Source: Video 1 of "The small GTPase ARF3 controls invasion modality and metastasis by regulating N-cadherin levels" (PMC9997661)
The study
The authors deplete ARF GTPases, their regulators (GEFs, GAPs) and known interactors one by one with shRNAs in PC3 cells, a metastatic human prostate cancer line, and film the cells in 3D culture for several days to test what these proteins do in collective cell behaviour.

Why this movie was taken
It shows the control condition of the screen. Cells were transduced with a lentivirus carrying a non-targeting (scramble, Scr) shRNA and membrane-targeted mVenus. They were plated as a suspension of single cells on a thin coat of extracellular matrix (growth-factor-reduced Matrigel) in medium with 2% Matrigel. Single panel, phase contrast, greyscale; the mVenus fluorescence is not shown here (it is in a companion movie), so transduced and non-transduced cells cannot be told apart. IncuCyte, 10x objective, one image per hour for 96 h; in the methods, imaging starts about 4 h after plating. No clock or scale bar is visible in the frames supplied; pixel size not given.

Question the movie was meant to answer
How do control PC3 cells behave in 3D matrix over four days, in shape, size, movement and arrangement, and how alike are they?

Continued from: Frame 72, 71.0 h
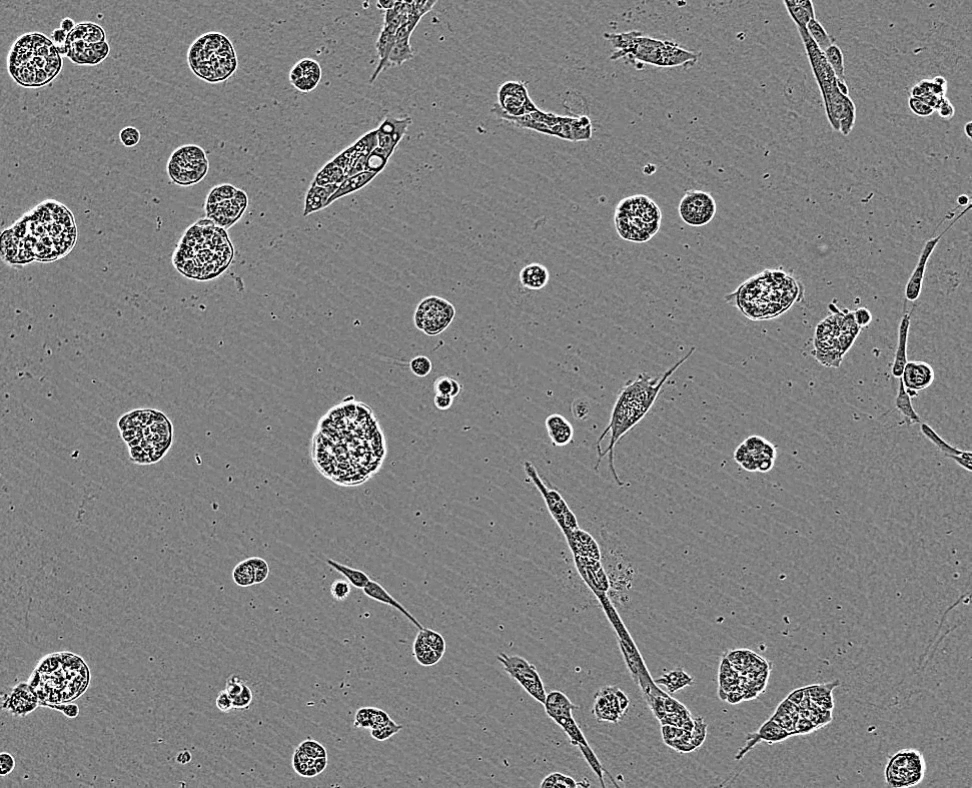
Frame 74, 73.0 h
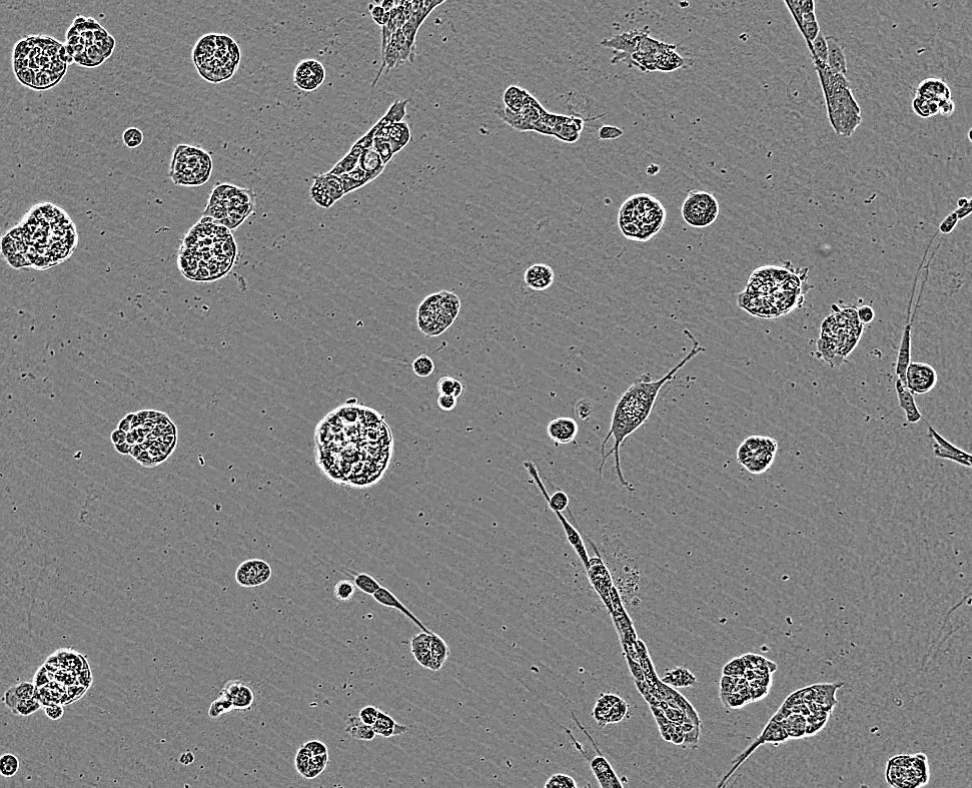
Cells are redistributing within chains, while some long-rounded groups start to probe the matrix. In the central strand, the lower shaft that had narrowed is refilled by 73 h as its upper end thins to a fibre carrying one round cell. Cells probably slide along one another through dynamic cadherin contacts. The round cell may be mitotic or may simply have lost traction. At the right edge the spindles stretch into a longer strand at 72 h, then the upper cells recoil, leaving two long fibres, probably membrane tethers or retraction fibres.

The lower-right group lengthens its tapered front each hour without breaking up, so protrusion and cohesion coexist. Two smooth upper-left groups become angular with fine spikes by 73 h, possibly early integrin–actin engagement; whether they invade remains open. The left group produces several marginal lobes, from division, blebbing or loosened cohesion. A small oval body leaves the upper chain's tip, trailing a thread.

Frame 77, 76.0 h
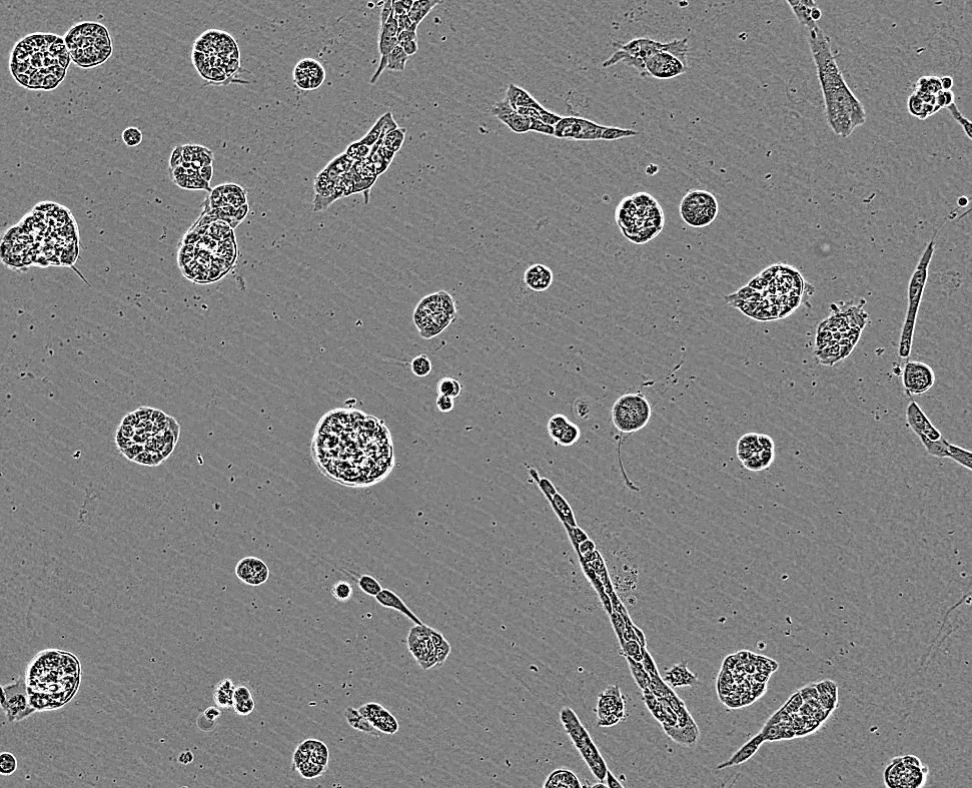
Division probably now feeds the motile chains as well as the round groups. In the central strand, the round cell at the upper end, which I had thought might be mitotic, is a pair of small bodies by 74 h and lies flat within the file by 76 h. Lower down, another cell bulges out at 74 h, is two small bodies at 75 h and rejoins the shaft by 76 h. Rounding, pairing and re-spreading fit mitosis followed by renewed integrin and cadherin attachment, though chromatin is unseen.

The spread body right of centre, the former round group of two or three cells, holds its long processes to 75 h, then becomes one smooth sphere within an hour, with little more than half its former footprint, leaving a thin fibre and a beaded trail. Because it held more than one cell, joint actomyosin contraction fits better than mitosis of a single cell, although a division inside it would be hidden.

The left group's lobes sink into a smooth sphere by 75 h, favouring reversible cohesion over shedding. The detached oval body rejoins the upper chain, while several round groups grow tapered or spiked fronts.

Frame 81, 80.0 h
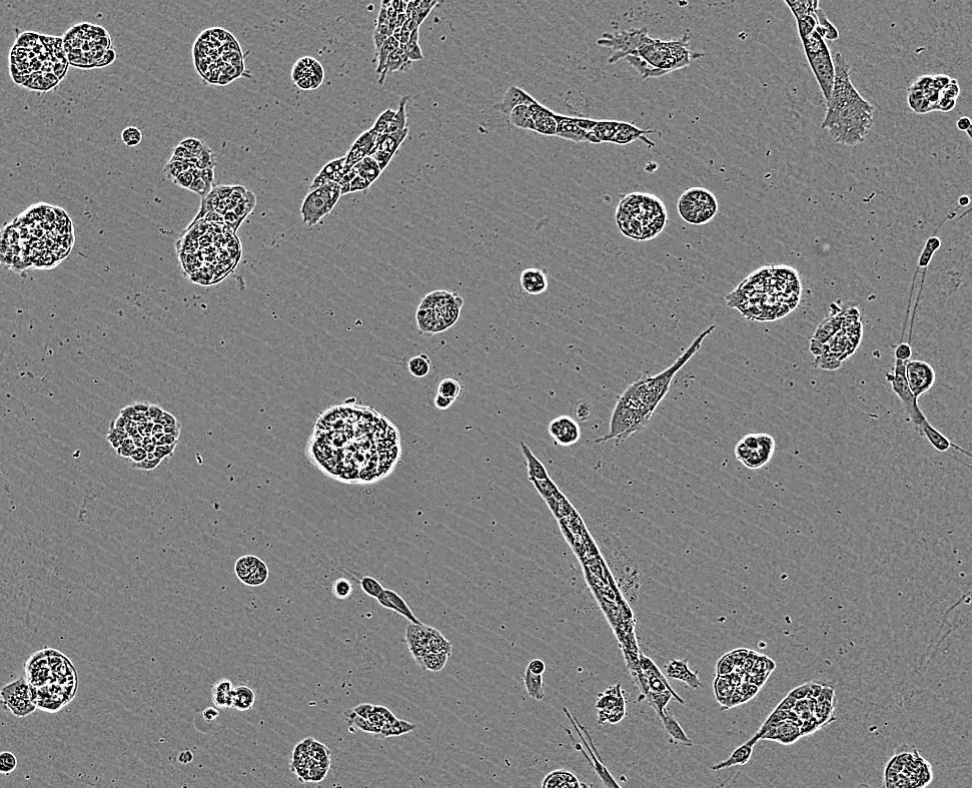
The motile cells are re-spreading and pulling against their chains. The spread body right of centre ends its round phase within an hour: by 77 h it is flat and ragged, with a clear boundary between at least two cells, and by 78 h it has a long front heading along its old beaded trail, while its rear fibres withdraw by 80 h. It was already multicellular when it first flattened, so its cells have probably contracted and re-spread together; whether one also divided cannot be told without nuclei.

At the right edge, traction or recoil probably splits the strand: its cells round into two bodies by 80 h, still joined by two long fibres. The central strand smooths along its shaft while cells fan out at its lower tip, and the upper-right chain gains a broad, fan-shaped leader.

Among round groups, cohesion moves both ways. One at left gains a lobe at 79 h and looks like a mulberry by 80 h, suggesting weaker compaction, while the left-edge group loses its process and fills its notch.

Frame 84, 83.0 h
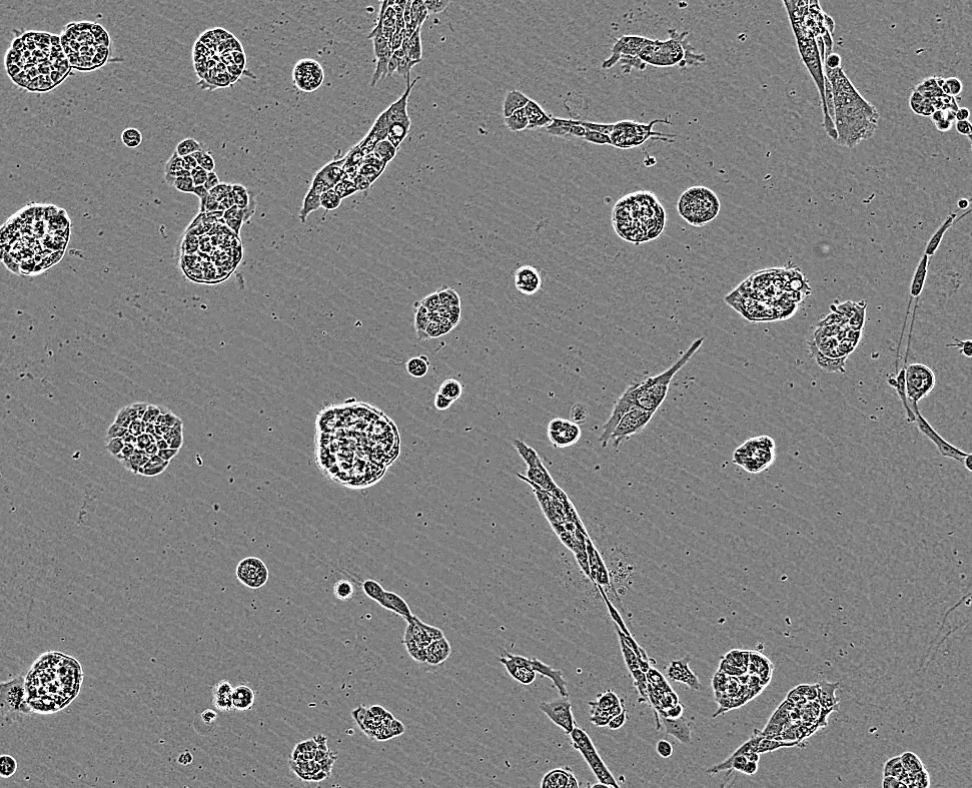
Traction within the motile files is now outpacing cohesion, and cells are shuttling along the links between them. In the central strand, the shaft thins at mid-length by 82 h and is a narrow bridge by 83 h, with its cells bunched into two cohesive ends, as expected if they pull in opposite directions through their contacts. A cell at its upper tip rounds at 81 h and re-flattens within an hour. The opposite happens near the upper margin: the upper-left multicellular cord extends a leading process and joins the flat sheet of cells above it by 82–83 h, so two invasive units become one.

At the right edge, bodies sit low on the long fibres at 81 h, one is back near the top by 82 h, and two spindles lie there by 83 h, so these probable tethers also serve as tracks. A lower-edge cell joins the nearby strand at 81 h but separates by 82 h.

The spread body right of centre again shows internal boundaries by 82–83 h, as expected of several cells held together. The upper-left groups and the mulberry-like one show more distinct cells, suggesting weaker compaction, while the upper-right group gains small spheres, from division, blebbing or arrivals.

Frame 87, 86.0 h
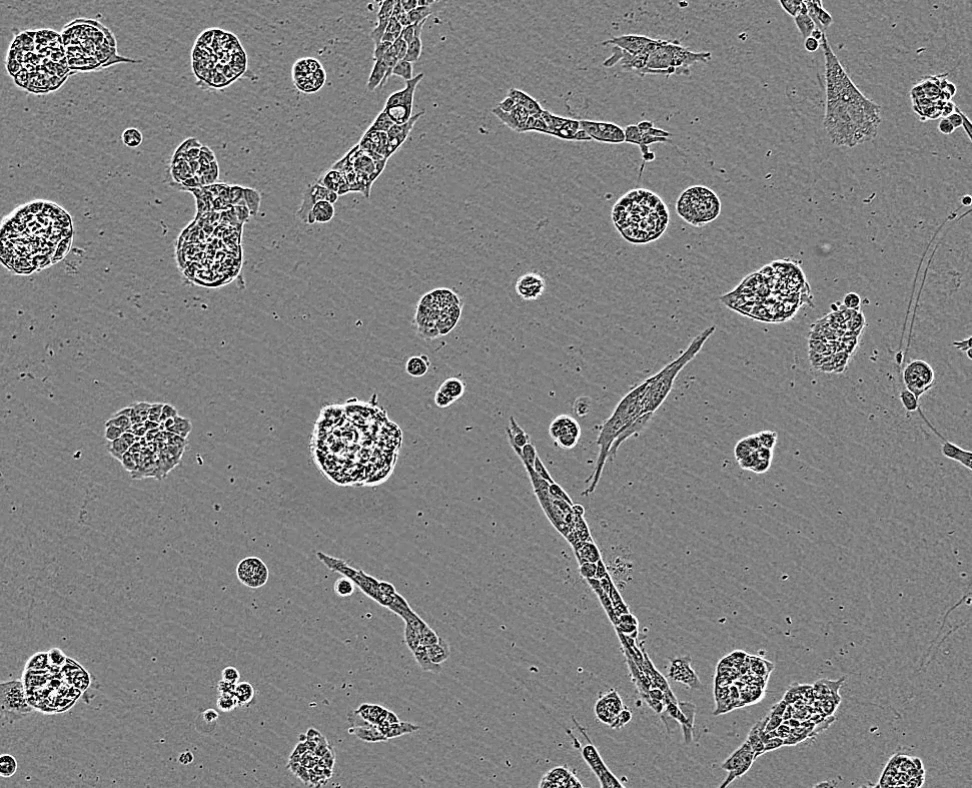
Cohesion recovers in the motile files as cells redistribute, so I was wrong at 83 h that traction was outpacing it. The central strand's narrow bridge refills within an hour, and by 86 h small rounded cells bead the shaft; inward sliding along cadherin contacts fits this speed better than growth, though some beads may be mitotic.

Left of the strand's lower half, a round group with a short chain sends a leading process past a lone round cell by 84 h. The group then narrows as the file thickens, so its cells are probably following that leader. The spread body right of centre also stretches at both ends while keeping internal boundaries, supporting several cells under opposed traction.

At the right edge, the spindles retreat up the long fibres by 84 h, leaving them almost bare. The mulberry-like group broadens into angular marginal cells, probably from increased matrix adhesion, while two upper-left groups lose the boundary between them and a third compacts.

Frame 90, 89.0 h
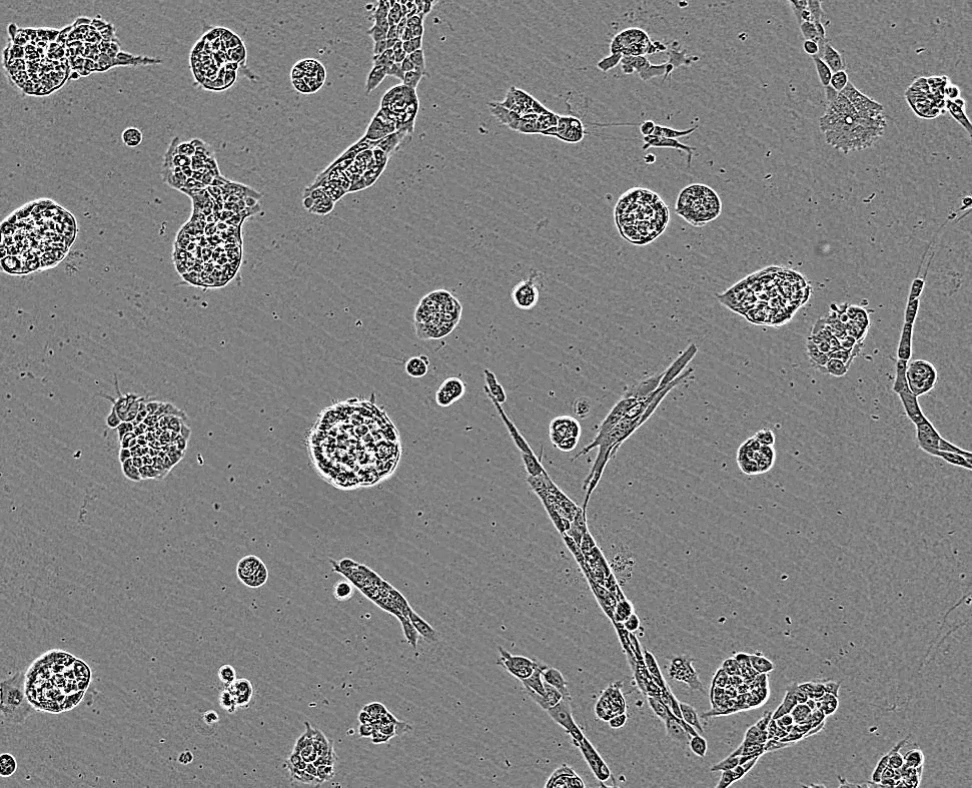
Motile cells are reusing old connections as tracks and building new links between files. At the right edge, elongated cells descend the nearly bare fibres by 88 h and form a continuous file along their lower part by 89 h; this speed fits migration better than division, strengthening the track idea. The spread body's lower process touches the central strand by 88 h and stays attached, while its interior separates into distinct spindles, so it is almost certainly several cells.

Elsewhere traction breaks links: the upper chain stretches at 87 h, then its leading cells pull free by 88 h, leaving a thin thread. A lower-edge strand separates and rejoins within two hours.

The leader of the lower-left file advances to 88 h, then recoils as cells extend from the opposite end, so I overstated its directional guidance. The large fan-shaped cell also shortens as chain cells gather behind it. The mulberry-like group pushes out one spiked marginal cell, probably actin-driven, while the rest stay joined.

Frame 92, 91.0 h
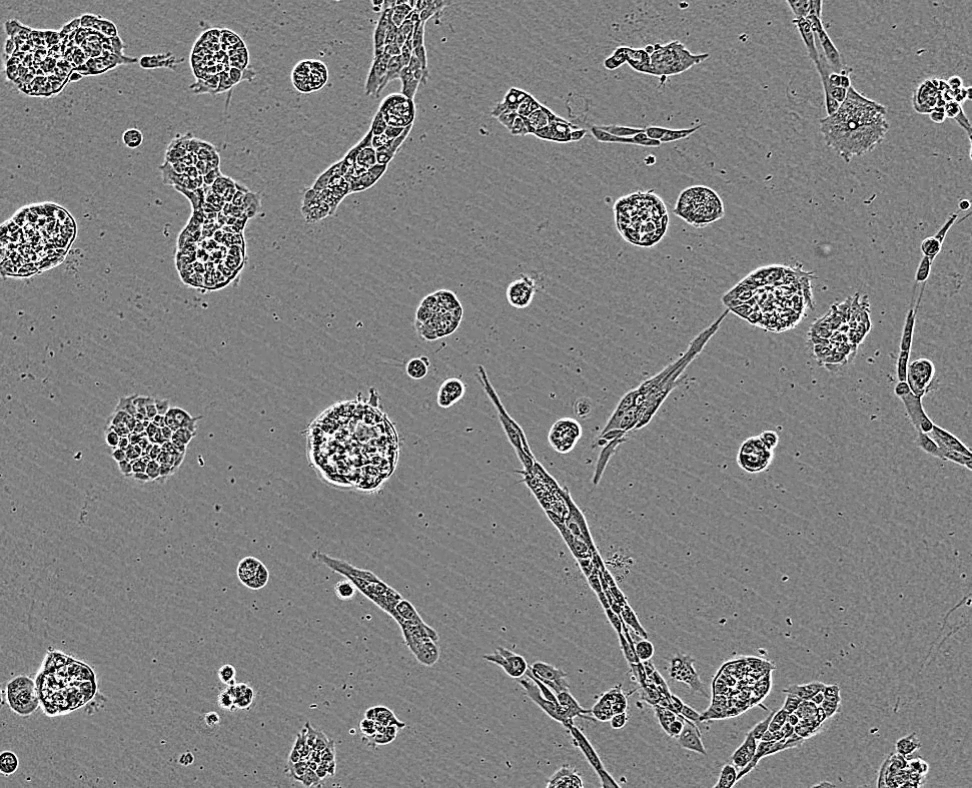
Motile cells are switching partners within hours. The spread multicellular body right of centre still touches the central strand at 90 h, but by 91 h it has pulled that end free and its opposite process meets the tapered round group, so front traction probably outpulled the older junction. The central strand's lower tip likewise reaches a neighbouring round group.

The upper cord's escaped cells move back along their thread as spindles and nearly touch the cord by 91 h, as recoil or guided migration would do. Near the upper-left margin, the opposite happens: a small spindle separates from its parent group. On the right-edge fibres, some cells climb back up by 90 h, breaking the continuous file.

The mulberry-like group takes back its spiked cell within an hour and flattens into a looser rosette with distinct cells, suggesting weaker compaction without dispersal. The lower-left file re-extends its leader past the lone round cell, so its recoil was only a pause. The flat cell at the left edge rounds up against its neighbouring group; mitosis or contraction could explain that.

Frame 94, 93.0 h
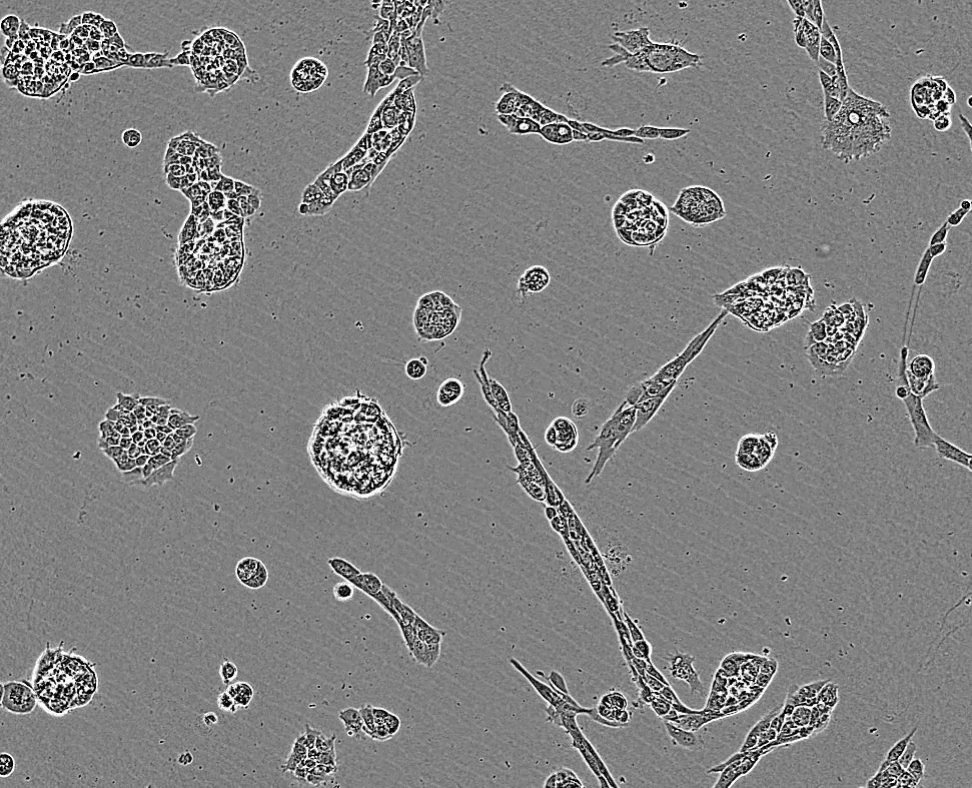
Cells are now bridging groups and closing gaps. Near the upper-left margin, the small spindle I reported as separating reaches both its parent and the neighbouring round group by 92 h, and by 93 h it is a continuous bridge. What looked like escape was therefore a connecting move, probably actin-driven protrusion followed by cadherin contact. The upper cord's escaped spindles also rejoin it by 92 h.

The central strand keeps its new contact at the lower tip. The attached round group tapers toward it and by 93 h is nearly continuous with the file, as expected if the junction carries traction, though the group's own spreading could contribute.

The mulberry-like group broadens into a sheet of polygonal cells with flat, spiked marginal cells, suggesting stronger matrix adhesion while junctions persist. A small lower group extends processes at 92 h, then largely rounds up within an hour, so spreading remains reversible. The right-edge fibres are again bare at mid-length, with cells gathered at either end.

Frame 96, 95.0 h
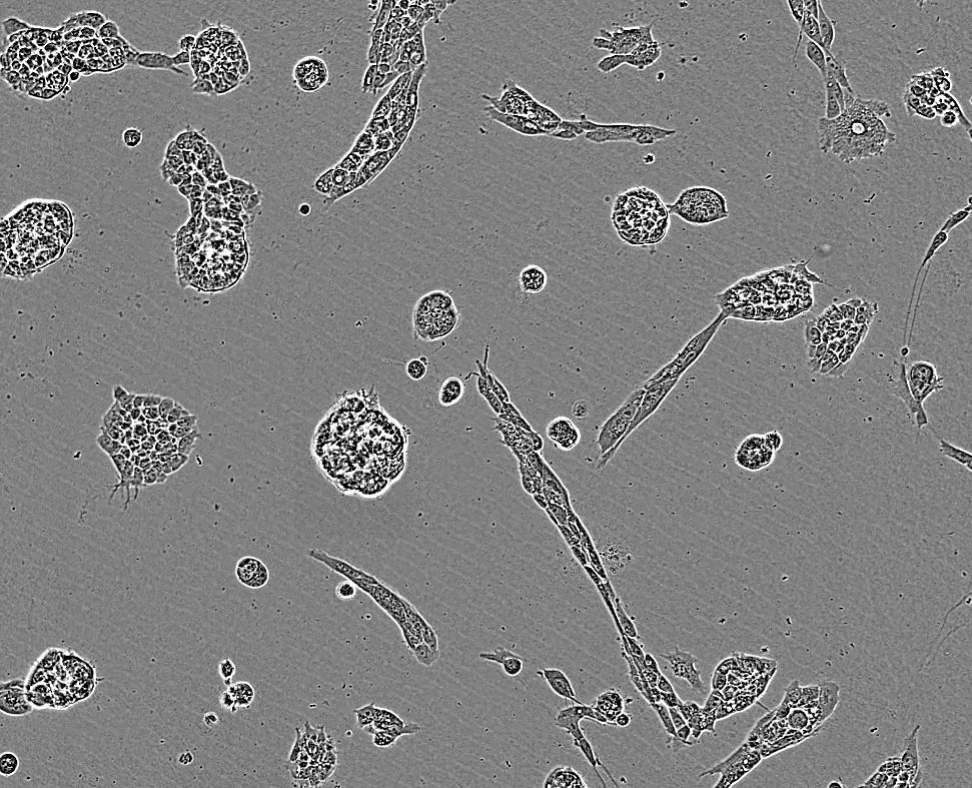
The control population ends the movie still mixed, with motile files trading partners while most compact groups persist. At the lower edge, traction probably exceeds junction strength: the forked file comes apart by 95 h, leaving separate spindles. The lower-left file instead contracts into a smooth rod at 94 h, then stretches past its round neighbour with a pointed leader, so contraction and protrusion alternate without loss of cohesion.

The upper-left bridge I called continuous is fragile: it detaches from the round group at 94 h and reattaches by 95 h. The spread body's lower process also reaches the central strand at 94 h, then recoils.

The mulberry-like sheet stays joined while one edge sends thin, branched strands beyond its former margin, either actin-driven probes or retraction fibres from an unseen advance. The large central mass stays round but carries fine spikes on its margin, so even the most compact group is now probing. A round group's taper now touches its neighbour. The upper-left cord, still joined to the sheet above it, releases a small dark sphere from its free tip, perhaps an extruded or dying cell.

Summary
PC3 cells on Matrigel balance cell–cell cohesion and cortical contraction, which round groups up, against matrix adhesion and protrusion, which spread them. Integrins, actomyosin and weak N-cadherin contacts are the likely agents, inferred rather than imaged; PC3 cells lack α-catenin (PMC3554680), which fits how readily contacts here break and re-form. At 0 h most cells were rounded and isolated. By 6–10 h motile cells converged into chains, which from 11 to 26 h mostly contracted into compact clusters, so the largest early groups formed by aggregation. Isolated spheres meanwhile became pairs in place from the first hour, with lasting gains in area, as division predicts. Groups were roundest at about 28–40 h. Spindles emerged and retracted repeatedly from about 11 h; the central strand shed granules at 39 h, and by 43–45 h one cell in a nearby doublet had lysed. Between 57 and 68 h the motile cells built long multicellular files, which then thinned, refilled and exchanged partners until 95 h; the upper-left cord joined the sheet above it at 82–83 h and stayed joined. Growth also enlarged groups: three cells at left at 0 h were replaced by a sheet of at least about 30 by 95 h, without visible recruitment, which fits three to four doublings. Cell-covered area was flat from about 18 to 36 h, then rose about 2.7-fold by 95 h through growth, spreading and some arrivals. Many groups became angular, spiked or lobed late on, while the large central mass stayed round, with fine marginal spikes by the end.

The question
Control PC3 cells are not alike. They form round clusters, long motile files, flattening sheets and mixed groups that are round with invasive fronts, all in one field (38, 71, 86 and 95 h). Size ranges from single cells to masses of many cells. Elongated objects rise from about 5% to about 22% of the total. Round groups mostly stay put, while spindles extend, retract and rejoin within hours. Individual cells and groups switch state, so these are not fixed classes, although inherited differences may bias them: in other work most PC3 cells were N-cadherin positive and a few E-cadherin positive (PMC3554680). The overall trend is toward larger, more connected and less smooth groups. The movie answers clearly that behaviour is heterogeneous, but only partly how much: it is one field, without scale, depth, nuclear marker or transduction status, and it cannot test ARF function.

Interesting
First, cells travel along fibres left by other cells, at the right edge (73–95 h) and the lower edge (45–57 h). Retraction fibres or remodelled matrix may guide later migration. I am moderately sure; membrane and laminin imaging, with laser cutting of fibres, would test it.

Second, round groups lose their smooth outline late. The median circularity of the larger groups is 0.90 at 28–40 h, drifts down from about 60 h and ends near 0.60, and one separate group becomes a polygonal sheet by 93 h. Merging adds to this measure, but isolated groups show the change too. Matrix thinning, a size threshold or weaker contractility could cause it. The change is clear, the cause unknown. Fresh Matrigel, protease, integrin or ROCK inhibitors, and different starting sizes would separate these.

Third, a few small spheres barely enlarge over 95 h. One in the upper left gains about 20% in area by 13–20 h, then slips back to within about 5% of its start, while a nearby sphere more than triples by 72 h. They could be quiescent, senescent, dead or poorly attached. The lack of growth is fairly certain, its meaning is not. A FUCCI reporter, viability dye, EdU and replating would tell.

